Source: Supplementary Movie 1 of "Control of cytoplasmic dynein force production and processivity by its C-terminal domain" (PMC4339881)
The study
The authors make recombinant rat cytoplasmic dynein motor domains in insect cells, with the tail replaced by a GST tag that joins two motors together. They compare a version with the whole motor domain (MD-WT) with one lacking its C-terminal region, using optical trapping and bulk assays.

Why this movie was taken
It is a purified-protein surface assay of many MD-WT motors acting together; there are no cells. MD-WT is attached to the coverslip through anti-GST antibodies, and taxol-stabilised microtubules are added with 3 mM ATP. Only the microtubules are fluorescent (rhodamine label, shown white on black); the motors are not labelled and cannot be seen. Single panel, imaged on a TIRF fluorescence microscope with a 1,000 ms camera acquisition time. Playback is 7× real time; no clock is printed and the exact frame interval is not stated. Scale bar 5 µm.

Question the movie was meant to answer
How do microtubules behave on a surface coated with MD-WT when ATP is present, and if they move, how?

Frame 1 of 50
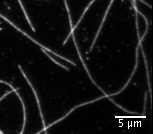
Dynein motor domains are tethered to the glass here, so whatever force they make should appear as movement of the microtubules above them. Each MD-WT motor is a GST-joined pair of heads held by anti-GST antibody. In dynein generally, ATP binding in the AAA+ ring weakens the stalk tip's grip on tubulin; after hydrolysis the head rebinds, and the linker's power stroke pulls as products leave. Dynein steps toward the minus end, so an anchored team should slide a microtubule with its plus end leading. Taxol blocks depolymerisation, so displacement of a whole filament should reflect transport rather than growth or shrinkage. The test is whether many intact motor domains working together produce such gliding, and whether it is smooth, directed or stalled.

At this moment the microtubules are already held at the surface: many filaments, several longer than 10 µm, lie sharply within the thin TIRF layer and cross one another. Microtubules are stiff, so the tight arc at the lower left and the long sinuous filament are probably held bent by several surface attachments, perhaps after earlier motor pushing. Several free ends are visible, but plus and minus ends are unmarked, and one frame cannot distinguish gliding from static binding.

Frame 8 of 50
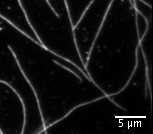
The motors are working as a team: MD-WT on the glass carries whole microtubules along their own axes. The short microtubule near the centre shows this best, because both its ends advance by about 2.7 µm while its length stays near 5.5 µm, which rules out growth or shrinkage. Other visible ends travel roughly 2.5–3.5 µm, advancing in every interval without pausing or reversing. With 1 s exposures, that is probably no faster than about 0.5 µm/s.

Neighbours glide in different, even opposite, directions, so bulk flow is not pushing them. Each filament's polarity probably sets its course, with the plus end leading if dynein walks minus-endward as expected.

The long central microtubule withdraws its trailing end along nearly the same curve, so many motors probably hold and pull it at once. Leading tips also reach other filaments without stalling. The arc and the sinuous filament look still because their contours hold, but uneven labelling along each lattice travels down that contour at about 0.4 µm per frame. Both are therefore being driven too, each along its own curved path.

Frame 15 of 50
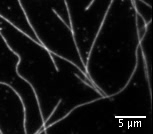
MD-WT teams keep every trackable microtubule gliding, but one filament now shows that they can also push hard enough to buckle it. The long microtubule at the left advances tip-first and stays nearly straight until its front reaches the field edge. An S-shaped bend then forms within about a frame and grows, so the rear is still being driven forward while the front is slowed or held, perhaps by inactive motors or an obstacle just out of view. The bend spans only a few µm, so surface attachments probably confine it on both sides.

Elsewhere, ends move about 3–4 µm, slightly more than before, and the short central microtubule keeps gliding into a bundle of other filaments. A leading tip that had run alongside another filament swings off, blurs briefly, then crosses to the far side. The tip was probably loose until new motors caught it. Not every front is recaptured at once: the filament that has run down into the central junction still slides at about 0.45 µm per frame, but no sharp tip emerges, only a faint haze growing beside the junction, so its front is probably raised. New filaments glide in from the top, bottom and right.

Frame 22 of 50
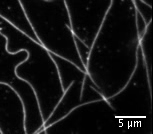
MD-WT teams keep driving the rear of the blocked microtubule forward, turning its single S-bend into a series of loops. Its contour up to the field edge lengthens by about 3.7 µm, while its lattice feeds in at 0.55–0.6 µm per frame, as fast as before the block. Nearly all the fed length is therefore stored in the loops: the front is held, and the motors behind are not measurably slowed. The path behind the loops stays put as the filament threads through it, probably guided by attached motors. Bends with radii of about 0.7 µm do not visibly break the filament.

A second filament is now hindered. The long microtubule from the upper left stops advancing its tip about 1 µm beyond the sinuous filament, while the short microtubule beside it glides on past. Its rear still comes forward at about 0.45 µm per frame and haze appears beside its front stretch, so slack is probably rising off the surface.

Hindrance can also slow a whole filament. Near the central crossing, the raised front drops back as a sharp segment over 4 µm long within a frame or two, too fast for gliding. The lattice behind it slows to about 0.2 µm per frame around this capture, then recovers, perhaps because the front was briefly caught and dragged. Elsewhere, one tip veers onto a steeper course and another hooks sideways, then straightens.

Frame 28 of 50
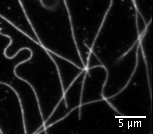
Pushing by the MD-WT team buckles a second microtubule, this time in the middle of the field. An arc nearly 8 µm long, part of the long filament from the upper left, spans a gap of about 5.5 µm. It is faint at first, then sharp a frame later. More than 2 µm of slack is too much for gliding to supply in two frames, but it matches what the motors behind delivered while the tip was stalled. It therefore built up above the TIRF layer until surface motors captured it. Straight afterwards the stalled front sets off again at about 0.45 µm per frame, and a bright patch on the lattice travels along the arc at the same rate. The arc's shape then changes little because the filament is threading through it, not because it has stopped.

The blocked left filament keeps feeding its loops, and another bowed filament enters at the top. On the right, a new front stays blurred at its tip, probably lifted off the surface. Elsewhere gliding continues: a second short microtubule, which entered earlier from the top, covers about 3.6 µm, somewhat more than its neighbours. Its front dims after crossing another filament, probably because it rides up over it. Another tip crosses the sinuous filament without stalling. One tip reaches the crowded central crossing, where its onward path cannot be resolved.

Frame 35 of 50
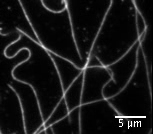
MD-WT teams go on delivering slack to the blocked left microtubule, and the surface now seems to lose its grip on part of it. The lower loops shift little while the uppermost one bulges sideways by about 1.5 µm, so the filament is threading through the older bends. In the last frame the stretch between this loop and the held front fades sharply. Compression has probably lifted it out of the TIRF layer, although a break cannot be excluded.

Elsewhere gliding persists. The long upper-left filament brings its rear into view, advancing about 0.5 µm per frame, yet the central arc lengthens much less. Most of the incoming length is therefore passing through the bend and out beyond it, so the front that had stalled is no longer blocked. The second short microtubule, about 5.5 µm long, crosses this arc as the bend sharpens, perhaps by dragging it. The lifted tip from the right sharpens, probably captured by motors, before merging with the arc. The lower-left curved filament brings its rear end into view, retreating along the same curve that the lattice has been following.

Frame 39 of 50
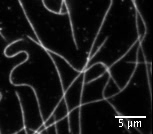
MD-WT motors are capturing loose filaments and restoring directed transport, while drive from behind still buckles hindered ones. Past the central crossing, a faint blur sharpens within two frames into a segment nearly 5 µm long, whose tip then advances about 0.5 µm per frame. It is probably the front that had entered the crossing: steady gliding since then, out of focus or along a neighbour, would have carried it about this far. On the right, a straight microtubule several µm long appears within one frame where there was none, probably landing from solution, and its visible end at once moves off at about 0.4 µm per frame. The front of the right-hand filament likewise swings in blurred beneath the arc and comes into focus, probably as motors draw it down, while its rear follows.

The long upper-left filament's rear advances about 2 µm. A bend before the crossing tightens, then relaxes as the arc beyond it rises, suggesting that slack passes through a temporary hindrance.

The looped left filament now seems to end in a tip that fades out gradually and creeps forward, while the stub at the field edge has reoriented. Motors still feed it at about 0.55 µm per frame, yet its sharp part hardly lengthens, so the new length is going out of focus. That favours a link raised above the TIRF layer over a break, without proving it. Elsewhere, ends keep gliding 1.5–2 µm without reversing.

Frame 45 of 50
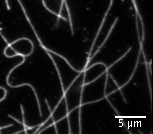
The looped left microtubule proves to be intact. For several frames its apparent tip stays diffuse while a lower bend sharpens into a corner, as MD-WT motors keep feeding filament in from behind at about 0.55 µm per frame; its rear end clears the crossing filaments only at the close of this interval. Then, within one frame, a closed loop about 4 µm across appears, crossing itself and running straight into the stub at the field edge. Gliding cannot supply that length so fast, so the missing link was probably raised above the TIRF layer until surface motors captured it. The contour is now nearly 6 µm longer than when the link was last in focus, which is what the motors fed in meanwhile. Its front has therefore been held throughout. The lower corner relaxes in the same frame, suggesting that stored compression was released.

In the centre, the second short microtubule glides clear of the arc, still about 5.5 µm long, leaving the arc continuous with the filament below it. The right-hand filament's rear advances over 2 µm while its front stays blurred at a crossing, probably lifted again. The microtubule that landed on the right slides nearly out of view. Other ends keep gliding 2–3.5 µm.

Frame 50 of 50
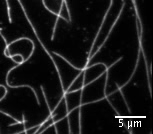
MD-WT teams sustain gliding to the end of the movie. The second short microtubule advances about 1.7 µm at both ends while staying near 5.4 µm long, and most other clear ends travel 2–2.7 µm without reversing.

Motors also keep pushing the looped left filament: its rear advances about 2 µm, and a small second loop opens where its strands had overlapped. The stretch leading to the field edge bends, so slack is still accumulating behind a front that is probably held. The loop stays joined to that stretch, supporting an intact filament.

In the centre, the long upper-left filament's rear slides about 2 µm clear of its neighbour while the arc ahead barely changes, and lattice marks run through the arc at about 0.5 µm per frame. This filament is therefore threading through the arc rather than enlarging it. Two blurred fronts, one entering from the top and one belonging to the right-hand filament below the central crossing, come into focus and extend, probably after surface motors recapture them.

MD-WT thus drives continuous, directed transport as a team, although unmarked ends leave its polarity untested here.

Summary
Paired MD-WT motor domains, fixed to the glass by anti-GST, work as teams that slide stabilised microtubules along their length. Each filament is held at many points, so its rear follows nearly the path its front took. By frame 8, clear ends had moved about 2.5–3.5 µm in several directions, while the short central microtubule stayed about 5.5 µm long. Even filaments with no visible ends were sliding, because uneven labelling travelled along their contours. Most filaments kept about 0.4–0.55 µm per frame to frame 50, probably close to the same figure per second. The interval is not stated, but the paper's companion yeast dynein movie moves roughly 0.1 µm per frame against a reported 120 nm/s, which implies about 1 s per frame if the cadence is shared.

The teams could also push. From about frame 14, one long microtubule buckled behind a held front. Its contour grew as fast as the motors fed it, forming loops; part of it left focus from frame 35, and it was seen to be continuous at frame 44. A second filament stalled at its tip around frames 19–24 and bowed in the centre, then its front moved on and the rest threaded through the arc. Blurred tips repeatedly sharpened, probably as motors recaptured raised fronts.

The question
The movie clearly answers the main question: with ATP, microtubules on MD-WT glide continuously and directionally along their own axes. Frames 1–8 show both ends of the short microtubule advancing together at constant length, and later frames show the motion persisting without visible reversals of clear ends. Opposite headings argue against flow. Hindered filaments buckle and loop while their rears keep advancing, although one slowed briefly around frames 17–20.

The mechanism is only partly answered. Unmarked ends leave polarity untested, so plus-end-leading motion is inferred from other dynein work. This movie has no no-ATP control. It contains no truncated motor either, but in the companion movie of the motor lacking its C-terminal region the bound microtubules stay in place, so gliding is not a general effect of the surface or of stage drift. Since the yeast motor, which naturally lacks that region, does glide, the truncated rat motor's failure cannot simply be put down to its absence.

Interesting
1. The looped microtubule bent to radii of about 0.7 µm without breaking, and its lattice kept feeding in at 0.5–0.6 µm per frame, undiminished. Many motors may share a small buckling load. In kinesin gliding, pinned microtubules break often, at an average radius of about 0.6 µm [PMC9719553], so this one was near that limit. Confidence in the held front is high, but not in its cause. Viewing a wider field, adding deliberate pinning sites and varying motor density would test this.

2. Two short microtubules and much longer ones moved at similar rates. Team speed may therefore depend little on motor number, as expected when each motor is lightly loaded. Confidence is moderate because few filaments were measured. Speed against length, at several motor densities, would test it.

3. Fronts crossed other microtubules, sometimes blurring, stalling or changing course before sharpening again. Sparse motors near the tip may let it lift and then be recaptured, making crossings points of steering and of slack build-up. Redirection and one stall are clear; lifting is probable. Height-sensitive imaging with labelled motors, over a range of densities, would test this.

